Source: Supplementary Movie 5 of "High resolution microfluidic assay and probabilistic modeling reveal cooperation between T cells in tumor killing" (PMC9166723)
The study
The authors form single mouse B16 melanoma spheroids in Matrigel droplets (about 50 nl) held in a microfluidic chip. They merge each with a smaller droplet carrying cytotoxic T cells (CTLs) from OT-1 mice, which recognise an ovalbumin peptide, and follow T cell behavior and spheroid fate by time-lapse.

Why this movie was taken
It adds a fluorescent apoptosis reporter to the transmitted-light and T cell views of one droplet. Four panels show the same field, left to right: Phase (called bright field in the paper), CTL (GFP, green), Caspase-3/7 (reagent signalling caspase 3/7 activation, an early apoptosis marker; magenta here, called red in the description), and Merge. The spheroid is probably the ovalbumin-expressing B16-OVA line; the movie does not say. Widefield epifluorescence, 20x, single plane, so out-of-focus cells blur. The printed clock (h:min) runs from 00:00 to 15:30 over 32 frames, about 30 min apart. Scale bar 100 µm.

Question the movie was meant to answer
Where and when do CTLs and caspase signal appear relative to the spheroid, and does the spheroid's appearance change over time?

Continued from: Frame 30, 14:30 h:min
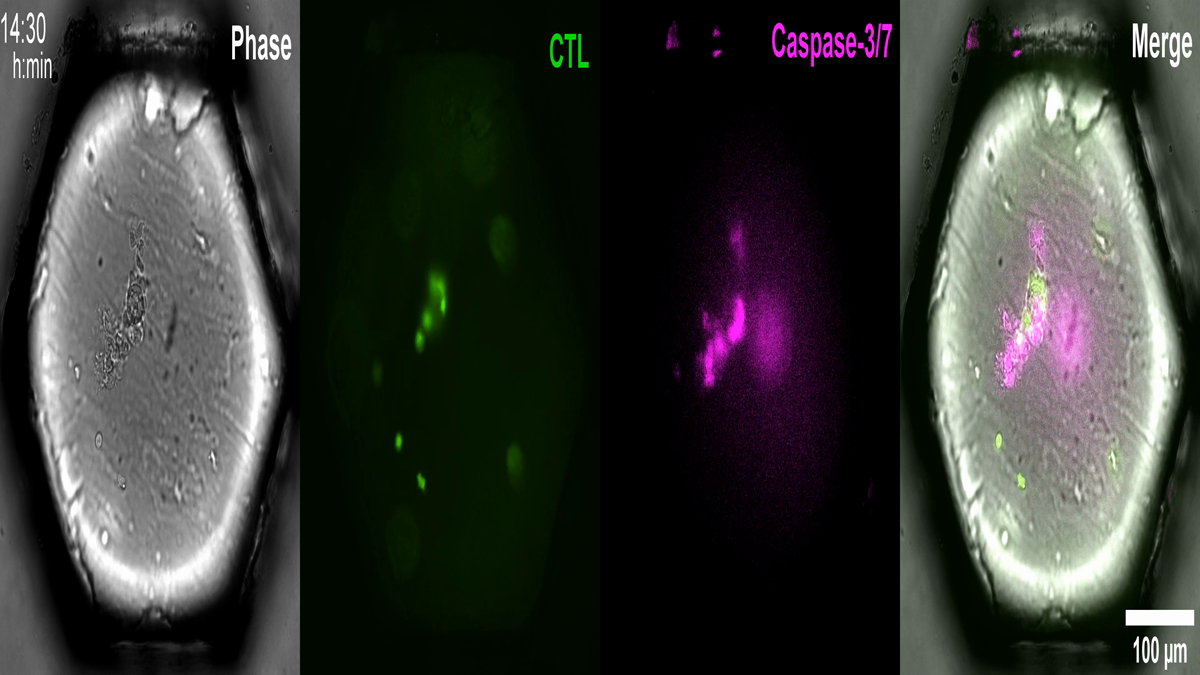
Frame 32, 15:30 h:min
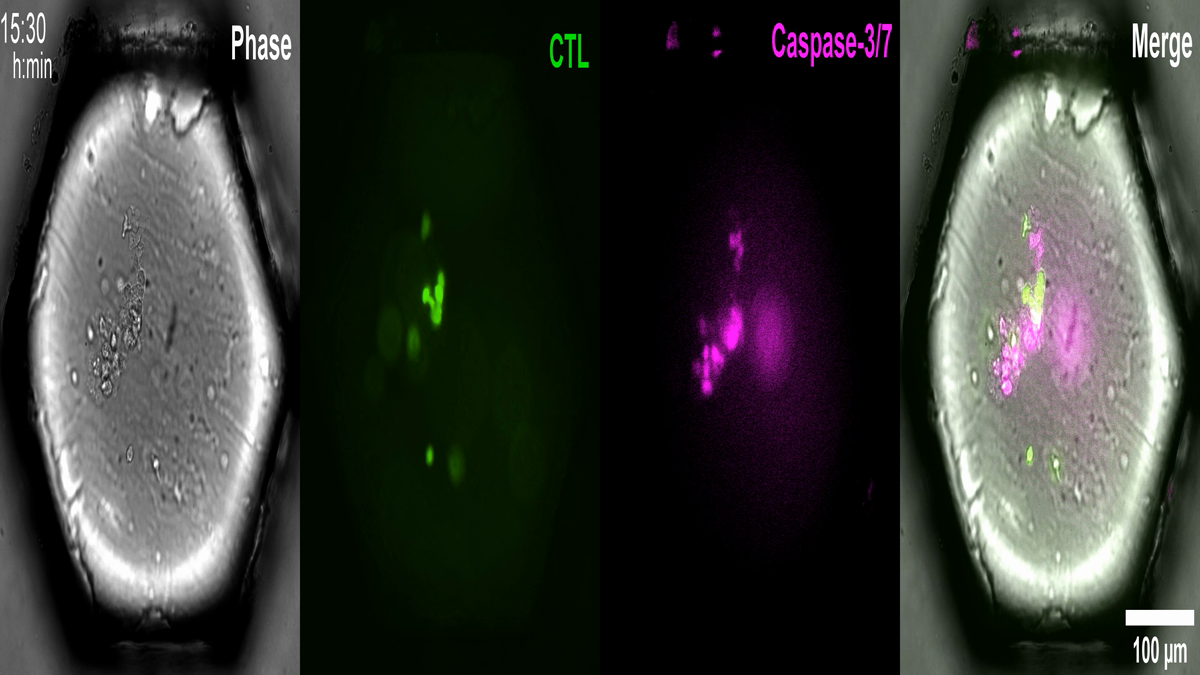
The tumour has lost its spheroid organisation: the narrow remnant of 14:30 is now a loose chain of rounded, granular pieces with no continuous border. Caspase-3/7 signal has resolved from near-continuous bands into separate spots at the upper pole and in the lower clump, as expected when apoptotic cells part and fragment, though sharper focus may contribute.

Several CTLs stay bunched on the middle segment, and by 15:30 another lies beside the upper caspase-positive pieces. Only about a third of the bunch's GFP area coincides with strong caspase signal, so most of these T cells are probably alive, perhaps on the last intact tumour cells. Others still move through the matrix. The small dying CTL's caspase signal has faded out, leaving a refractile body out of focus, so late-stage loss of contents and defocus both remain possible.

Overall, persistent GFP overlap from 05:30 preceded caspase spread at 08:30 and break-up from about 10:00, and GFP on the tumour rose roughly sevenfold from 05:30 to the end. That order supports CTL killing, but early death predated contact, and this droplet has no control. In another movie from this study without a caspase reporter, CTLs gather on a B16-OVA spheroid that fragments, while a wild-type B16 spheroid with CTLs around it stays compact for 20 h. That makes antigen recognition the likeliest driver, and death from droplet culture alone less likely.

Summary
OT-1 CTLs crawl through the matrix, stop where their receptors find peptide-MHC, and can activate caspases in the bound target through granzymes or Fas. The melanoma spheroid began cohesive, with a small internal caspase-3/7 focus that predated any visible contact, and crept about 30 µm through the gel in the first 4.5 h before any CTL stayed on it. Until about 04:30, CTLs passed within about 10 µm of the tumour without staying. From 05:30, GFP persisted at its lower flank, probably reflecting antigen-driven retention. Caspase activity broadened at 08:30, when the tumour cells became granular and shed fragments. By 10:00 a caspase-positive clump stood apart, as expected when dying cells lose adhesion. At 12:30, several CTL signals lay along the body and its junction with the clump, while the rest of the body kept a smooth border. Caspase-positive material appeared at the upper pole by 13:00, and the cohesive outline failed at 14:30. By 15:30 only a loose chain of pieces remained, with CTLs bunched on its middle segment. GFP on the tumour rose about sevenfold between 05:30 and 15:30.

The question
The movie answers where and when clearly at the scale of the spheroid, but cause only partly. CTLs are away from the tumour at 00:00 and 02:30, stay on it from 05:30, and accumulate until 15:30. Caspase signal starts as one internal focus, broadens at 08:30, is strongest in the detached clump at 12:30 and marks both ends at 15:30. The spheroid changes from smooth and compact to granular, then fragmented. This order fits CTL killing, and in the study's paired movie CTLs gather on a B16-OVA spheroid that fragments but not on a wild-type one, which stays compact. Early death, a single plane, 30 min gaps and the lack of a caspase-labelled control still leave cause open. The stationary diffuse caspase patch beside the tumour appears separate and should not be counted as spheroid killing. It also brightened by more than a half without visible CTL engagement, as did the haze around it, so modest rises in the focus before 08:00 are weak evidence.

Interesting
First, the tumour came apart locally, starting on the flank where GFP first persisted, about three hours after contact, while the remainder stayed cohesive for hours. Killing may spread cell by cell from an entry site, with each death needing several sublethal hits, as reported for OT-1 CTLs on B16F10/OVA cells (PMC8410835), though the early caspase focus lay nearby. Confidence is moderate; confocal imaging at 1-2 min intervals, with antigen-negative spheroids, would test it.

Second, a small CTL sat rounded at one spot from about 02:00, carried a caspase signal from 11:00 that peaked near 14:00, and had dimmed in both labels by 14:30. It could reflect activation-induced death, killing by another T cell or culture stress; the long immobility before caspase activation suggests it was already unfit. Confidence is moderate for its death and low for the cause; compare CTL death without targets, with Fas blockade and with perforin-deficient CTLs.

Third, the late CTL bunch lay mainly on a segment where caspase signal had weakened as GFP rose. CTLs may release dead targets and gather on surviving cells, or chemokines such as CCL3 and CCL4, which mediate CTL swarming in other tumour models (PMC7669268), may hold them together. Confidence is low because depth is unresolved; tracking in 3D with a tumour viability label and CCR5 blockade could separate these.

